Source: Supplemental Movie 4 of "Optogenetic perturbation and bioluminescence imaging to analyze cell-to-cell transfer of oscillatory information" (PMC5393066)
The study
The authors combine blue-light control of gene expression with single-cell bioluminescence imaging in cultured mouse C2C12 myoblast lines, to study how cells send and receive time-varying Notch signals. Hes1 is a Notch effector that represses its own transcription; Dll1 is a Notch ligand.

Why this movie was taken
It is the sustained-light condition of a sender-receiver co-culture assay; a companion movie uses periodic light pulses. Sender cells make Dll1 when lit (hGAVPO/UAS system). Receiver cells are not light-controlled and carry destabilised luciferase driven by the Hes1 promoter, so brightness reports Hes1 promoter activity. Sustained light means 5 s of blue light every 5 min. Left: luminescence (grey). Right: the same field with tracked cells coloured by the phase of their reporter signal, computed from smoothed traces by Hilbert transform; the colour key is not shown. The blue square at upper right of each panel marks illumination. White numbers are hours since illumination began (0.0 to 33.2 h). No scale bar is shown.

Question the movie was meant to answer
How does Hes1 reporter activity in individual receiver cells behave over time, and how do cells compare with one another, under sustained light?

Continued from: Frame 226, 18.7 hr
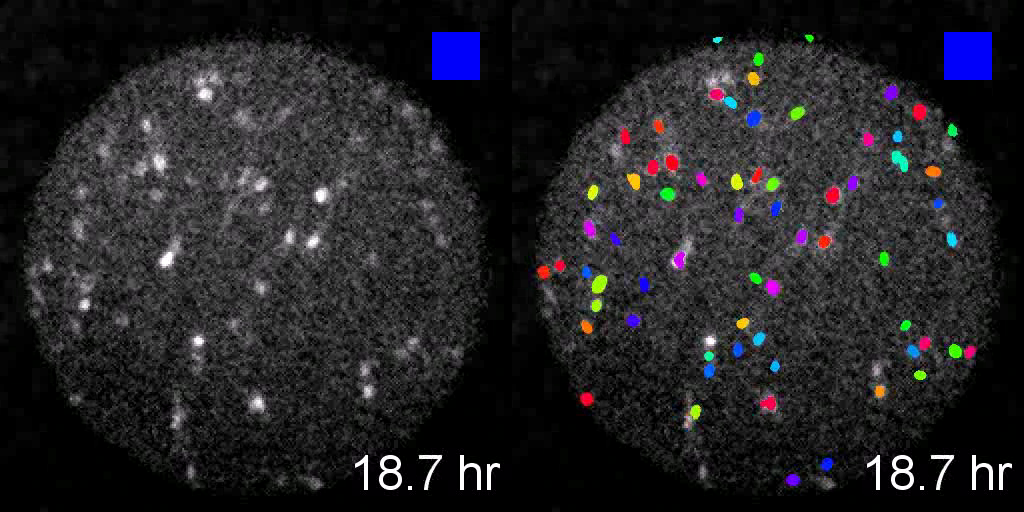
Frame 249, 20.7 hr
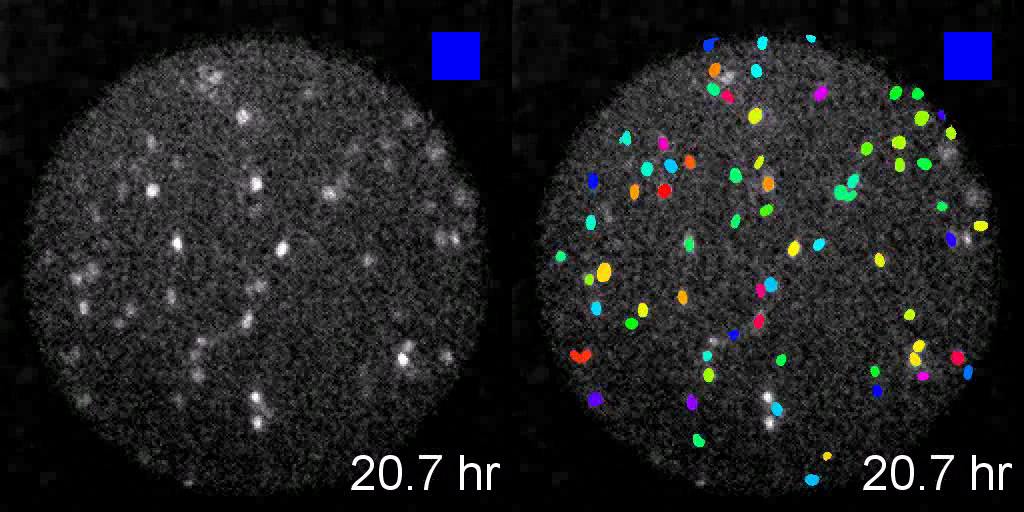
Receivers in the upper-left group show the Hes1 loop's handover clearly: two neighbours that were near peak at 18.7 h fade together to a trough or near it, while the cell just below them climbs from trough at about 19.4 h to near peak by 20.7 h. An upper-central and a lower-right cell also rise, peaking around 19.7–20.0 h, then stay luminous beyond peak, presumably because reporter decay trails promoter shut-off.

Alignment again forms and dissolves. The centre-right cells that had climbed together separate, one fading while the other stays bright, a gap of roughly a third of a cycle. Conversely, many upper-right receivers pass peak around 20 h and share a falling phase by 20.7 h. Their light changes are small, so shared Dll1 input, ancestry or chance all remain possible, and elsewhere phases still span the cycle.

A bright lower-centre cell elongates at 19.4 h and resolves into two bodies by 20.0 h, probably a division. Its single marker doesn't follow both clearly, so sister phases cannot be compared.

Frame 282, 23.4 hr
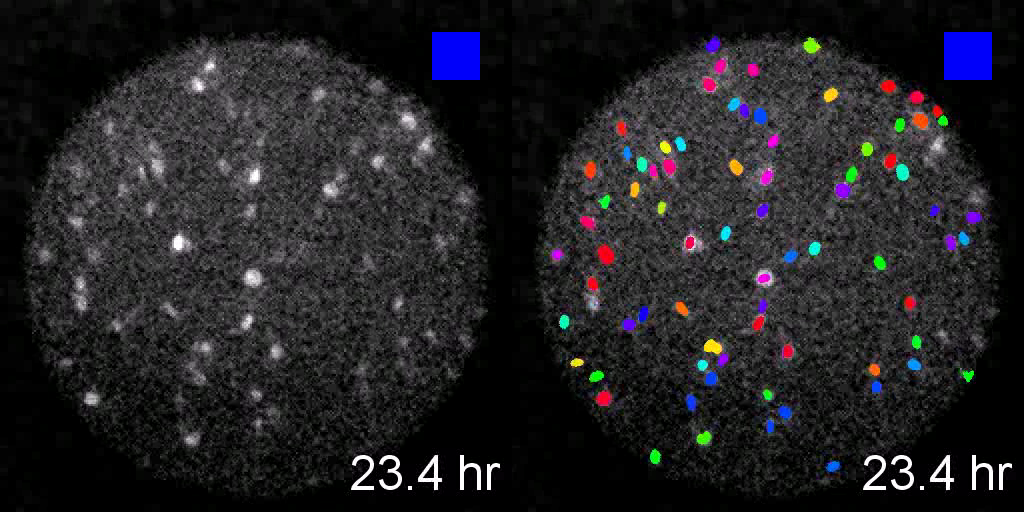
Receivers still run through full Hes1 cycles under steady drive. One near the lower-left margin peaks at 21.2 h, dims through a trough and peaks again at 23.4 h, a clean 2.2 h cycle as expected if Hes1 protein represses its promoter and then decays. The upper-right receivers that shared a falling phase at 20.7 h pass their troughs but do not return together: some peak around 22.2–22.5 h and are low again by 23.4 h, while others peak only then, two of them brightly. Their alignment thus dissolves within about one cycle, as expected of unlocked cells whose periods differ. Phases elsewhere span the cycle.

The upper-left cell I described as climbing from trough to peak resolves into two bodies at 21.6 h and then dims, so probable division means mitotic rounding may have contributed to its brightening. A central receiver is bright from about 21.6 h; near 23.0 h it spreads into a larger, fainter body while its total light barely changes, then brightens as a rounded body by 23.4 h. Spreading rather than promoter shut-off explains that dip, and rounding before mitosis is likely.

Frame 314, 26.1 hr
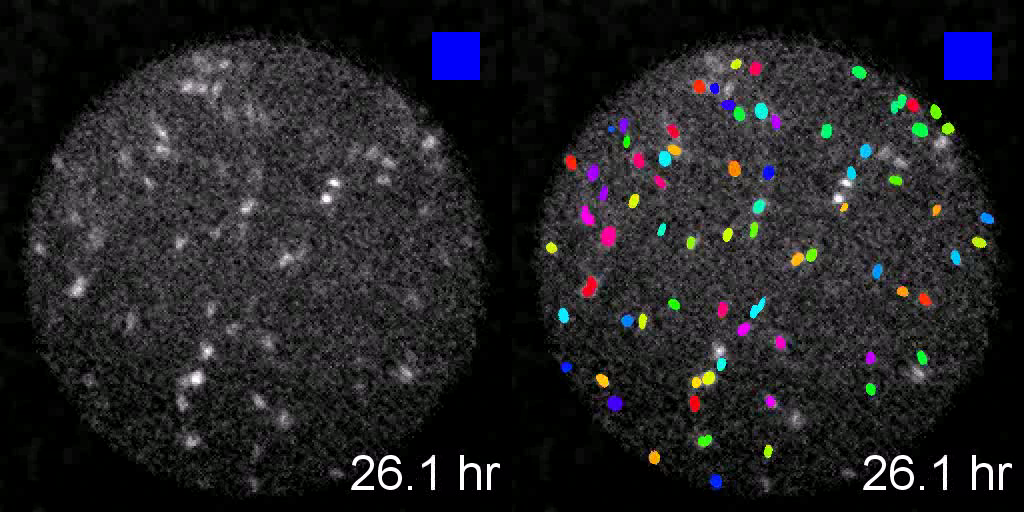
Receivers keep cycling, but cell by cell their Hes1 periods vary. The lower-left cell I gave a clean 2.2 h cycle fades after 23.4 h and is only rising again at 26.1 h, so this cycle is longer, perhaps because Hes1 clears more slowly or Notch input has changed. Two adjoining upper-central cells peak about half an hour apart and dim in that order, keeping a small lag.

The upper-right group's phases are scattered at 24.3 h, then many gather in a falling phase by 26.1 h, so local alignment is regained as well as lost.

The rounded central receiver resolves into two bodies by 23.8 h, so division is the likely reason for its change in shape and brightness. One body dims by 24.7 h while the other stays bright until about 25.2 h, so probable sisters can diverge quickly. Two upper-right cells probably divide too, one of them first swelling into a diffuse body at about 25.2–25.7 h, and resolve into pairs by 25.7 and 26.1 h. Their brightness changes therefore aren't purely promoter activity.

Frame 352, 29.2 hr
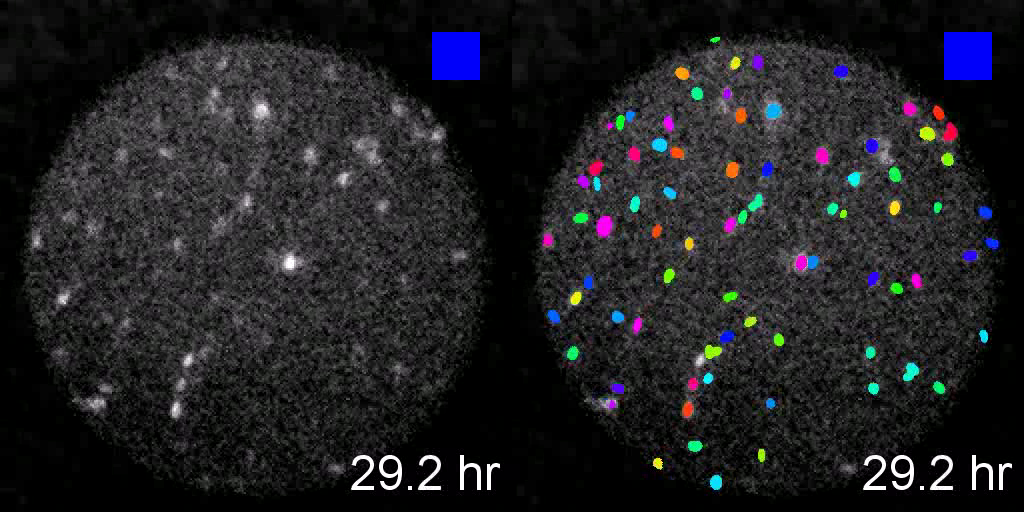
Receivers that had probably just divided resume Hes1 pulsing. The bright right-of-centre pair, probable sisters, dims at 26.6 h, brightens strongly together by 27.2 h and fades in step from 27.7 h. Because this rise follows separation, it is more likely promoter activity than mitotic rounding. Closely matched phases at 27.7–28.2 h fit shared Hes1 and Notch inheritance, but by 28.7 h one has faded faster.

A lower-centre receiver completes a cycle in roughly 3 h, dimming after 26.1 h and peaking again near 29 h, as expected of repression and release. Its neighbour broadens at 26.7–26.9 h, resolves into two bodies by about 27.4 h and dims, probably by dividing. Two touching central cells do not hold a fixed relation: their gap varies between about 0.15 and 0.45 of a cycle, and the dimmer one's phase becomes erratic as its neighbour outshines it. That neighbour is brilliant and compact by 29.2 h, so rounding may contribute.

An upper-central receiver brightens from 27.7 h and stays bright despite erratic phases, making its Hes1 timing uncertain. Population-wide, phases still span the cycle.

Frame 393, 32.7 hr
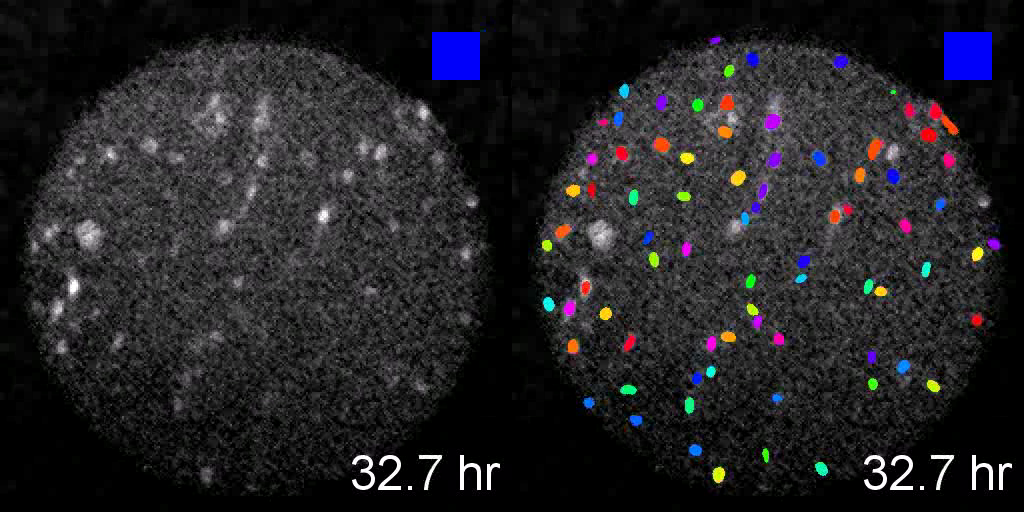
Receivers keep cycling after more than 30 h of steady drive, so the Hes1 loop hasn't damped out. In a column of receivers running from upper centre toward the middle, most peak around 30.4–31.0 h, while those at the lower end lag, peaking nearer 31.5 h. Most dim through a trough and are rising by 32.7 h, as Hes1 repression lifts. Keeping that order suggests locally related timing, through ancestry, contact or chance. A left-margin pair peaks near 30.4 h and again by 32.7 h, about 2.3 h apart, with a small lag.

The brilliant central receiver stays bright to about 31.0 h, then fades without resolving into two, so an ordinary pulse now fits better than the rounding I suggested. It and its touching neighbour end closer in phase.

Several upper-right receivers gather near peak at 32.7 h, but phases elsewhere span the cycle. A large, diffuse left-hand body has no marker; it may be a rounded or detaching cell, and its light cannot be read as Hes1 timing.

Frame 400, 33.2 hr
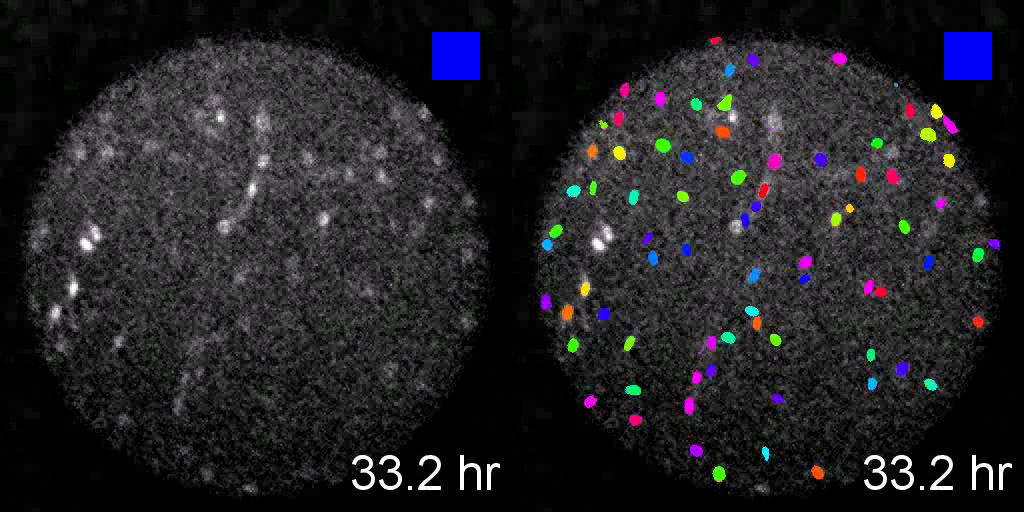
Receivers end the recording still cycling after 33 h of steady drive. In the upper-central column, cells climb to peak by about 33.2 h, roughly 2.5 h after their last one, as Hes1 repression lifts; the middle cell brightens most, and those at the lower end still lag near trough or early rise. The left-margin pair keeps its lag, the second cell peaking around 33.0 h as the first moves past. Several upper-right receivers and the bright right-of-centre cell pass peak and dim, as expected of renewed repression.

The large left-hand body resolves into two adjoining bright bodies by 33.0 h, so probable division replaces my detaching-cell suggestion. About one tracked cell in ten, mostly dim, runs through most of a phase cycle in 0.5 h, too fast for Hes1. Similar leaps occur about as often earlier in the movie, so they probably reflect noise in weak signals rather than a late change in the cells.

Across the movie, sustained light permits persistent, individually timed pulses with local, temporary alignment, but imposes no common rhythm.

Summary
Light-driven senders should make Dll1, which activates Notch in touching receivers and switches on Hes1. Hes1 protein then represses its own promoter until it decays, and the unstable luciferase follows with some lag. Senders, Dll1 and Hes1 protein are not visible here; only receiver promoter activity is.

Receivers started unevenly active, many in a similar phase range. Many shared a pulse, brightest at about 2.3–3.3 h, when total reporter light reached about three times its 1.2 h low; it fell back by 4–4.6 h. Cells then re-entered pulses at different times, and by about 5.5 h phases were no more aligned than chance. Individual receivers kept pulsing to 33.2 h, with clearer cycles lasting roughly 2.2–3 h and varying even within one cell; the strongest pulses in a cell were often 3–6 h apart, with weaker cycles between. Small groups aligned and separated: lower-centre cells near 11 h, upper-right cells around 20–21 h, and an upper-central column from about 30 h. Several bright cells resolved into two, probably by dividing (for example 12.7–12.9, 15.7–16.2, 18.2 and 23.8 h). Some first spread into a larger, fainter body, so brightness near division is not purely promoter activity.

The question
Under sustained light, individual receivers pulse repeatedly, without settling at a steady level, and mostly out of step with one another. Phase coherence (1 would be perfect) is about 0.46 for the first 5 h, then averages 0.12, close to the 0.11 expected by chance; in the companion pulsed-light movie it averages about 0.30 over the same later period. Synchrony here is early and partial, then local and temporary.

It answers only partly how regular the pulses are and what the light does. There is no dark condition for this co-culture, phases are noisy in dim cells, and pulsing could partly be independent of induced Dll1.

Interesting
1. Receivers shared phases at 0.0 h, before induced Dll1 could accumulate, and lost this alignment by about 5.5 h. In the companion culture, receivers were close to unaligned for the 2 h before light and gathered in phase only after it, so early alignment is not a general feature of these cultures. A medium change could have set the clocks here, or phases read just before a large common pulse may look more alike than they are. Confidence is moderate for the alignment and low for the cause. Test: record for several hours before light, delay illumination after medium change, and include dark and sender-free controls.

2. Probable sisters sometimes pulsed together and then diverged: one right-of-centre pair matched at 27.7–28.2 h, but one had faded faster by 28.7 h. Pairs separating at about 18.2 and 23.8 h became unequal within about an hour. Inherited Hes1 and Notch signal could set a temporary shared phase. Confidence is low because there are few pairs. Test: add a nuclear marker, track lineages, and compare sisters with unrelated neighbours.

3. Upper-central column cells peaked around 30.4–31.0 h, the lower end nearer 31.5 h, and kept that order to 33.2 h. Ancestry, shared Dll1 exposure or coupling could explain it; Dll1 made by myogenic cells themselves also oscillates every 2–3 h (PMC7910593), so receivers might signal to one another. Confidence is low to moderate. Test: label senders and lineages, block Notch cleavage, and compare with position-shuffled phases.

